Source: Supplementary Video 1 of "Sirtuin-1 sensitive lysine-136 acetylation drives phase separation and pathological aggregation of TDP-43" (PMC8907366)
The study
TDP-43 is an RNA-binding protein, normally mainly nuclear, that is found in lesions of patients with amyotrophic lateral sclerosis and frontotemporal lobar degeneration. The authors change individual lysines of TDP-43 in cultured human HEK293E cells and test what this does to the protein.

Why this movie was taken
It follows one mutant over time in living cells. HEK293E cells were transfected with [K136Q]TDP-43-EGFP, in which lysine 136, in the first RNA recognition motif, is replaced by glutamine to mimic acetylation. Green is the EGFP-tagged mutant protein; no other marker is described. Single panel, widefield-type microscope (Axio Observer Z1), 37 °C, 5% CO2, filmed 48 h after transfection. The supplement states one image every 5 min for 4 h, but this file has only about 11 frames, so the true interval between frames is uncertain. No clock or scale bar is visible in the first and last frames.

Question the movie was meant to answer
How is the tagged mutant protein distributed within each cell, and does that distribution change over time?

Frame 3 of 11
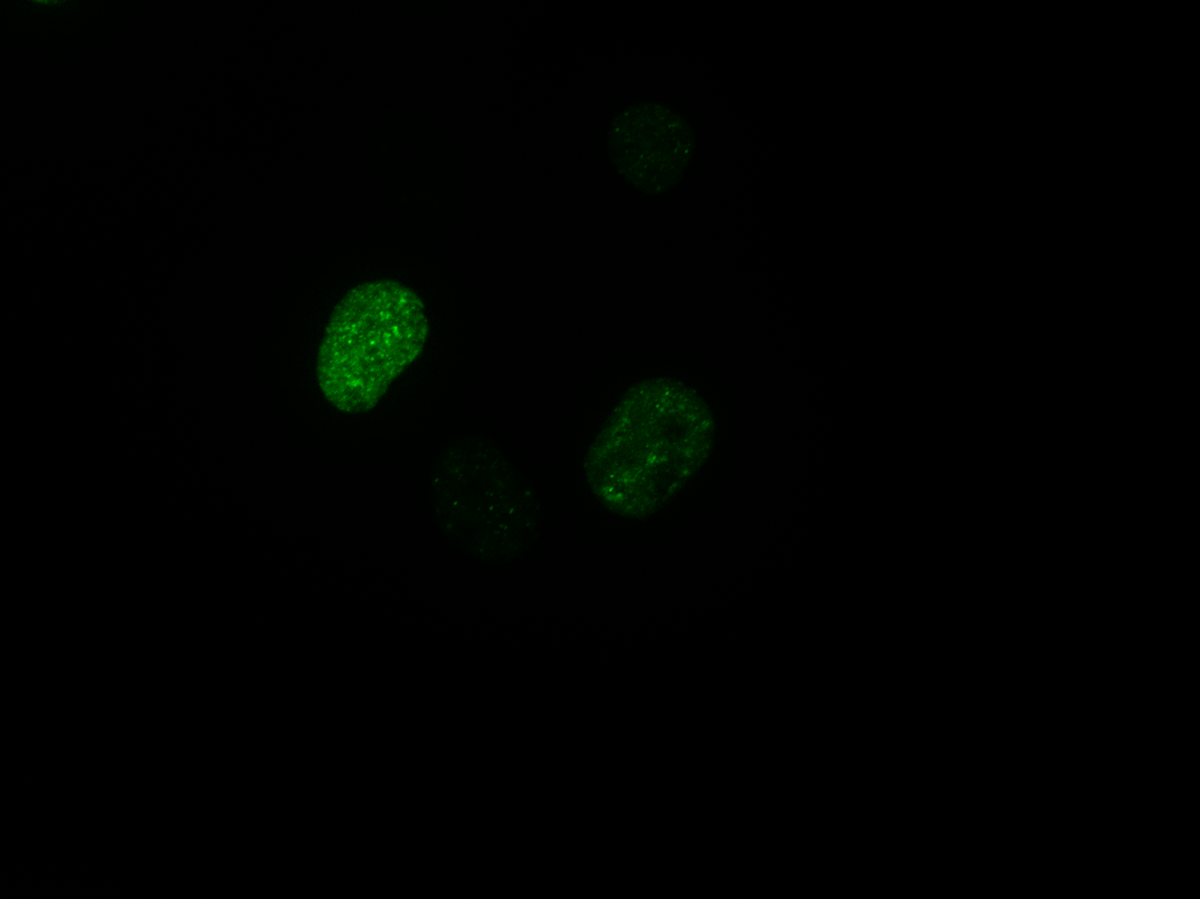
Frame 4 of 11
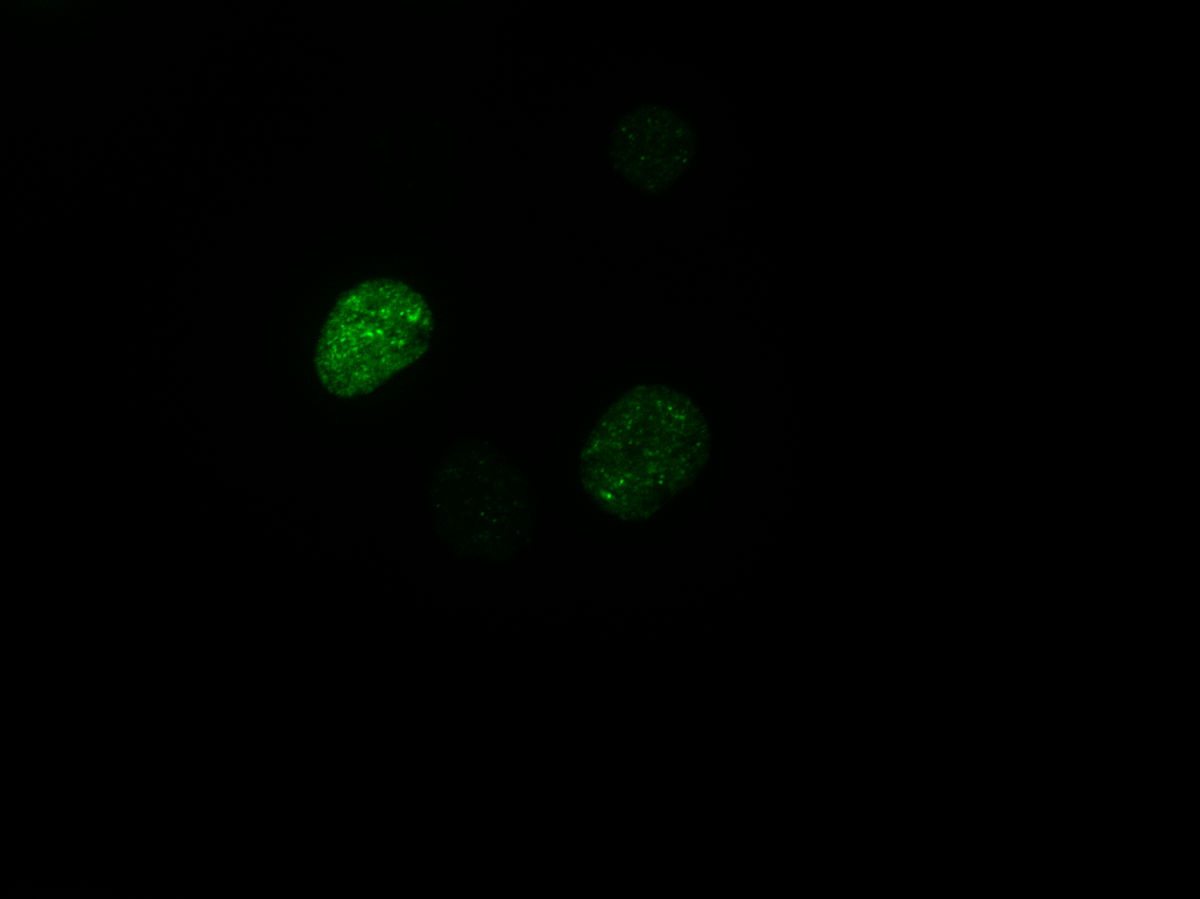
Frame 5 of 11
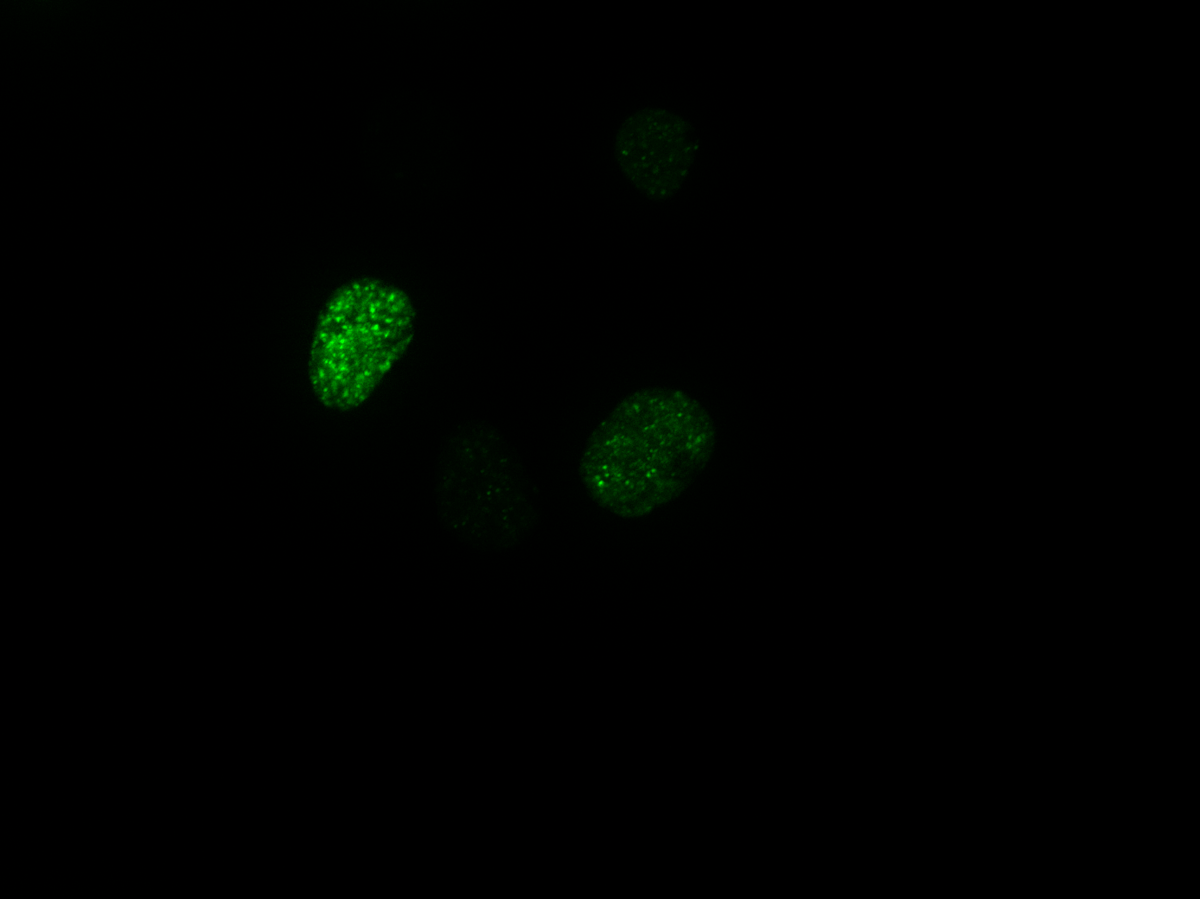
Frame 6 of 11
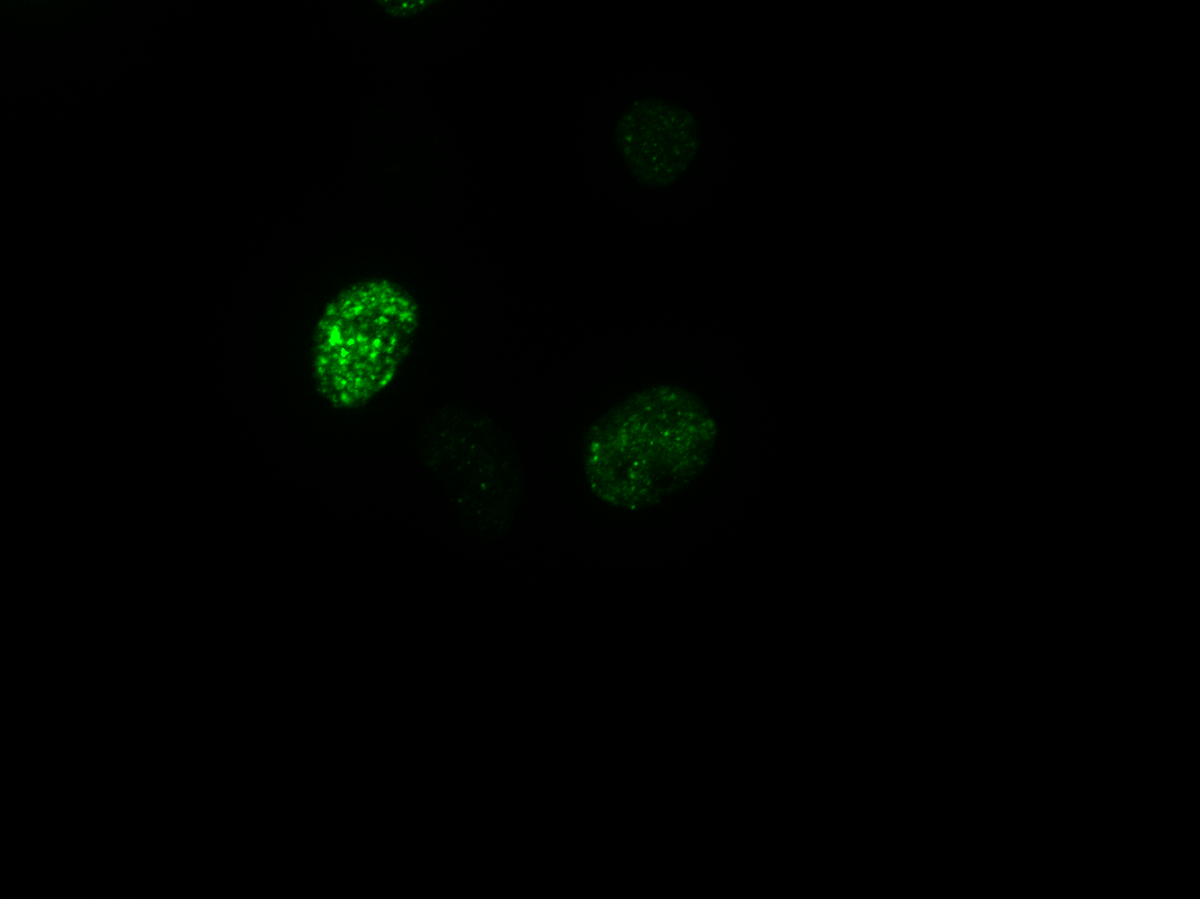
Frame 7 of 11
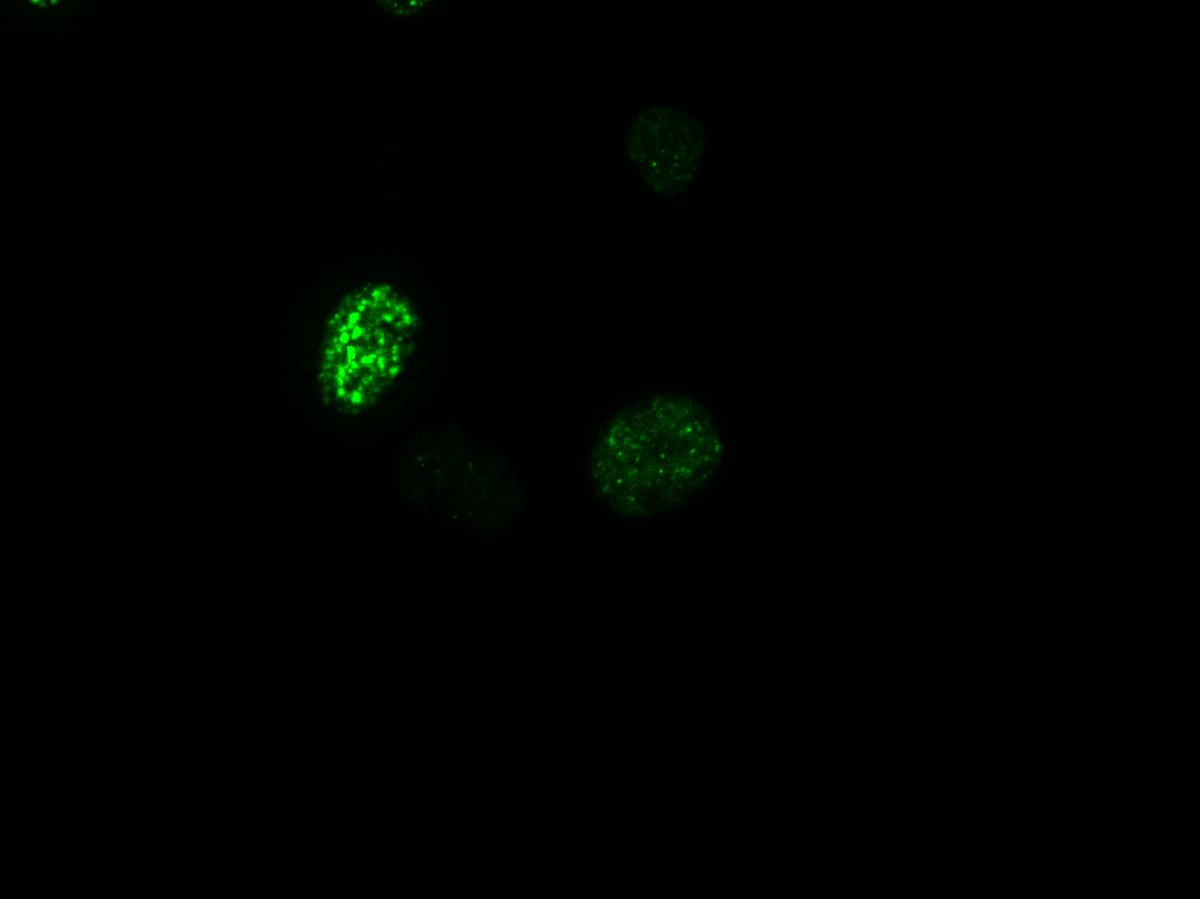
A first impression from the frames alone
Switch-like coarsening after a quiet start, with no matching rise in protein. Seen: mutant TDP-43 stays granular for four frames, then foci rise from about 13% to about 43% of the nuclear signal over three frames and hold at 43-44% through frame 10. Total signal rises by only at least a tenth in that time. Inference: a slow gain in dose alone would not be expected to give so sudden a change unless the cell sat very close to a saturation threshold. A change in cell state (less nuclear RNA or transcription, stress, cell-cycle stage, a modification of TDP-43) or a nucleation event could have released assembly. It is unusual that this happens in a cell already expressing for about 48 h.

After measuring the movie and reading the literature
One nucleus: TDP-43 mutant grains become clumps
In one of four fully visible cell nuclei, a mutant form of the ALS protein TDP-43 gathered from fine grains into large clumps over about five frames, as a ramp rather than a sharp switch, while that nucleus shrank and the protein in it became about 30% denser; why it happened was not tested.

What cannot be tested comes first: nothing here tests the cause. There is no calibrated dose, z-stack, stress or RNA reporter, or wild-type movie, and neither of the two other movies catches onset.

What is seen is one event. In one of four fully visible nuclei, an EGFP-tagged TDP-43 mutant that binds RNA poorly goes from fine grains to large bodies. Coarse texture rises 2.4-fold in this nucleus and 1.1 to 1.3-fold in the other three on the same measure. Signal between bodies falls about 20%, and about 40% as a share of the mean. A neighbour's steady total argues against a gain change. Two more nuclei show bright bodies late, but only as slices at the frame edge.

The first reader's description is partly right. Change starts at frame 4 and proceeds in similar steps to frame 8, which looks like a ramp; but a sigmoid fits best if frames 9 and 10 are added, so the shape is not settled. Up to 10% of core pixels are clipped at the plateau, capping its height but not creating its timing. Protein does not stay level: total rises at least 14% from frame 1 to 8, the nucleus shrinks, and mean intensity rises about 30%.

The leading account, at about 55%, is ordinary concentration-dependent demixing in the most concentrated nucleus. Such dependence is published for GFP-TDP-43 in HEK293 nuclei, and RNA-binding-poor mutants condense more readily. Several measurements go against it. Texture changes at frame 4 before density rises. Density and texture rise together only as trends; their steps do not correlate significantly (0.47, p 0.21). A dim nucleus gains about 65% in density without converting, though it stays far below the bright one. The drop between bodies is not expected from one fixed saturation level. A changed cell state (25%) or delayed nucleation (12%) therefore remains open. Against a field-wide trigger, the other three nuclei also shrink, yet do not convert.

The source paper says this mutant was recorded going into phase separation and fusing, citing the videos. Figures 1, 4 and 5 show both diffuse and clumpy cells, droplets with genuine acetylation, fusion and fixed-cell sizes, but not onset or dose. The authors told referees that a concentration-dependent assay could not be done. What remains new is one time course in one nucleus.

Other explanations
(a) A fall in saturation level through stress, light, osmotic change, less RNA or a modification (about 25%). For: the other 3 of 3 whole nuclei also shrink, 9-15% by frame 9; two edge slices show late bodies; texture moves before density; stress promotes TDP-43 foci. Against: 3 of 4 whole nuclei shrink without converting; area and CV correlate only as trends (rho -0.90; steps -0.27, p 0.49); dim nuclei in movie 3 do not convert under repeated imaging. The lower nucleus's shrinkage may partly be a threshold effect as it dims.
(b) Delayed nucleation from a supersaturated state (about 12%). For: p10 falls about 20%. Against: foci from frame 1, graded growth in many places; no nucleation event resolved.
(c) Focus or rotation bringing existing large bodies into view (about 8% as the whole cause; likely part of frame 11). For: one plane; nucleus moves and elongates; rim sharpness is 0.96-1.04 in frames 1-6, 0.81-0.95 in 7-10 and 1.27 at 11. Against: graded change over five frames, persistence, three neighbours unchanged on the same measures. Z-stacks are needed to close this.
(d) Display or gain artefact: excluded as main cause; the right nucleus total stays within -5 to +3% over frames 1-9, and clipping cannot lower p10.
(e) One fixed threshold for all cells: not decided. A top-edge slice has bright foci at median 22-26 in frames 6-10 while the bright nucleus was granular at median about 80, but an edge slice is not a dose measure.

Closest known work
Nearest: PMC8445024 (opened): GFP-TDP-43 foci in HEK293 nuclei form in a concentration-dependent way, with foci measures plotted against nuclear fluorescence per cell. Same principle and cell family; differs in being wild type and C-terminal variants in an induction series, not one K136Q cell followed through conversion. PMC8907366 (source, opened): same movie, the diffuse-to-droplet course stated in words. What is left as new: only the time course in one nucleus. Others opened: PMC11109982, RNA-binding-deficient TDP-43 condenses more in nuclei, less diffuse protein, fusion; PMC13081914, 2KQ condensates enlarge and fuse after splicing or export block; PMC10567115, K145Q foci increased by arsenite; PMC10023653, live endogenous puncta and anisosomes under arsenite; PMC10998863, nuclear bodies under oxidative and hyperosmotic stress. PMC12918987 opened but only a 1,732-character record was available; no match to the search terms.

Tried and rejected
Sharp switch: not supported, but the shape is model-dependent (hinge best for frames 1-8, sigmoid for 1-10, line for 1-11). Constant protein: rejected, mean density about +30%. Gain artefact: rejected. Clipping as sole cause of the plateau: rejected, start unchanged at clip levels 220 to 130. Pure focus change: unlikely, not closed. Shrinkage as cause and density as cause: neither passes a step-to-step test. My first draft gave a one-third fall between bodies; smoothing to reduce shot noise gives about 20%. My first draft also said other cells in the field changed too; narrowed to two edge slices. Autocorrelation width was noisy. A check gave no output (rerun as 12); part of a check failed (rerun as 19); a check used a wrong crop.

